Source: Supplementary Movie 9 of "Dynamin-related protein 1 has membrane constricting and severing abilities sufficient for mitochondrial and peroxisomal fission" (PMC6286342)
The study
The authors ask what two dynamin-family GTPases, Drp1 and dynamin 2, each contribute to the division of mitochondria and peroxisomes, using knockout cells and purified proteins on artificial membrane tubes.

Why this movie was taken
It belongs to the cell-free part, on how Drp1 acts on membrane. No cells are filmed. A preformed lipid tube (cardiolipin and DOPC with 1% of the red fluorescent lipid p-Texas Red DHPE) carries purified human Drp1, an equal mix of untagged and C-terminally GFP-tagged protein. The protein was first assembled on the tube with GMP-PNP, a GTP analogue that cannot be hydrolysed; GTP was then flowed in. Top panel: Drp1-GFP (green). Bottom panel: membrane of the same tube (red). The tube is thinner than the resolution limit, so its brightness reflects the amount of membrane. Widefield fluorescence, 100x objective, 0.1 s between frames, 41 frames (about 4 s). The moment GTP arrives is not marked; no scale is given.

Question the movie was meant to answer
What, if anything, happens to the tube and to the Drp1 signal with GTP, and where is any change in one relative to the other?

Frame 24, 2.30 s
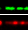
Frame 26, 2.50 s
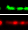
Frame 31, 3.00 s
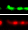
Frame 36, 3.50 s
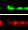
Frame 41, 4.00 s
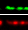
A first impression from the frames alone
Drp1 coat outlasts scission and keeps the severed membrane narrow. Seen: for 1.7 s after the break most Drp1-GFP remains on the cut segment. Faint lipid follows the bent coat to its tip and does not visibly drain into the neighbouring bulge or widen. Inference: this cut did not need wholesale coat disassembly, which argues against models in which loss of the whole scaffold is what lets the membrane break. Local loss at the edge remains possible. Clipped signal and the C-terminal GFP tag limit how far this can be pushed.

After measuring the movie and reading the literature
Drp1 coat stays on after this cut
In one filmed cut of an artificial membrane tube, most of the Drp1 coat stayed on the cut end and the membrane under it stayed narrow for 1.7 seconds while the coat's free end shortened by about a sixth; the paper already reports intact coats in 26 of 35 cuts, and a second movie shows a coat piece fading after its cut.

First, what could not be tested: the green channel is clipped, there is one event of this type, and no file compares long-term coat lifetime on cut and uncut tubes or with a different label. Two other movies partly go against a general claim.

A tube carrying three Drp1 patches is cut at the left edge of the longest. Whether that patch must fall off for the membrane to break is the question.

The observation holds for this event. Lipid vanishes beside the patch between frames 23 and 24, and the patch is present in every later frame, for 1.7 s. Relative to the two uncut patches it keeps about 88% of its green; pixels that are never clipped give the same figure, and the coat interior is unchanged. Membrane per unit length under the coat, not clipped, is 369 before and 369 after, and lipid follows the bent coat to near its tip. The measure can see a loss: in Movie 10, cut under its coat, lipid falls about tenfold within 0.3 s.

The coat is not unchanged. It shortens by about 18% and its end recoils, mainly at frames 25-26. Shedding, sliding and compaction cannot be told apart.

Against generalising: in Movie 10 both pieces outlast the break, but as knots on retracted ends, and the right one falls from 1753 to 1003 from about 1.3 s after the cut. In Movie 8, lipid only, distant narrow zones keep their depth, but those beside the cut grow shallower (336 to 414 and 315 to 366 on the right) and one disappears on the left. So a severed end may also relax, at least with protein not described as tagged.

The interpretation is partly supported. Loss of the whole visible coat did not precede this one cut. Local loss at the edge, which most disassembly models would accept, is not excluded. That the coat causes the narrowness is inferred, not tested. GMP-PNP preassembly and the GFP tag, described elsewhere as making oligomers disassembly-refractory, may prolong persistence.

The main point is published. The paper counts 26 intact and 9 split scaffolds among 35 cuts and shows this event in Fig. 7c to 0.2 s after the cut; Fig. 5 already shows narrowing under GMP-PNP clusters. It does not report post-cut duration, lipid under the coat, or shortening in passages read. Later Drp1 work argues that longer residence, not rapid disassembly, favours fission, and dynamin-amphiphysin cuts beside coated clusters. What remains is a small measurement on one event.

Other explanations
1. Loss of terminal subunits triggers the cut. For: green edge and lipid shoulder at columns 4-5 thin by frame 23, the last frame before the gap. Against: the main green step is at frame 26, about 0.2 s after the gap. About 30%; compatible with the best explanation.
2. Coat locked by residual GMP-PNP or the C-terminal GFP. For: preassembled with GMP-PNP; PMC7479153 reports disassembly-refractory mEGFP-Drp1; in Movie 8, whose Drp1 is not described as tagged, near-cut narrow zones relax. Against: 1:1 mix with WT; Movie 10, same mix, does lose coat. About 40% as a contributor.
3. Narrowness from pinning or slow lipid flow. Against: Movie 10 drains in 0.3 s; the tip bends freely. About 15%.
4. Clipping hides large subunit loss. Against: never-clipped pixels give 0.88, and lipid stays narrow. These cannot exclude moderate loss in the clipped core. Loss above half about 10%.
5. Cut unrelated to Drp1 (photodamage, mechanical). No nucleotide-free movie was available to test it. About 5%.

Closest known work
Nearest: PMC6286342 (opened), the same event, intact scaffolds in 26/35. Left as new: only 1.7 s of post-cut persistence, unchanged lipid per length under the coat and 18% shortening, from one event.
PMC5780043 (opened, passages): dynamin-amphiphysin; fission at uncoated membrane flanking clusters; similar geometry, different protein.
PMC10761769 (opened, passages): Drp1 with a C-terminal extension cuts nanotubes, WT alone does not; argues longer oligomer residence rather than rapid disassembly favours fission. Same direction; no post-cut coat measurement in passages read.
PMC7479153 (opened, passages): GFP-Drp1 forms disassembly-refractory oligomers; tag caveat.
PMC6355196 (opened, passages): simulations where disassembly assists fission; the model class addressed.
PMC13534707 (opened, passages): Vps1 constriction with inferred local disassembly.
PMC5221619 was unavailable.

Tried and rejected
Clipped-Gaussian reconstruction: invalid at the bend. Raw green decline as disassembly: largely shared with uncut coats. Membrane widening as slow draining: equal or greater under uncut coats. Green rise at left margin in frames 23-33 as coat carried on the other stump: about 2% of the coat, at the image border, undecided.
Went against my reading: the 12% step and 18% shortening; Movie 10's right piece fading from 1753 to 1003; Movie 8 narrow zones tracked across the cut, matched by order and recoil: right side 336 to 414, 315 to 366, 267 to 303, and farther 173 to 169; left side one zone lost, 276 to 397, 360 to 516 (uncertain match). So relaxation is graded toward the cut. My first report called Movie 8's near-cut loss merely suggestive and omitted Movie 10's late loss. A check was a syntax error.

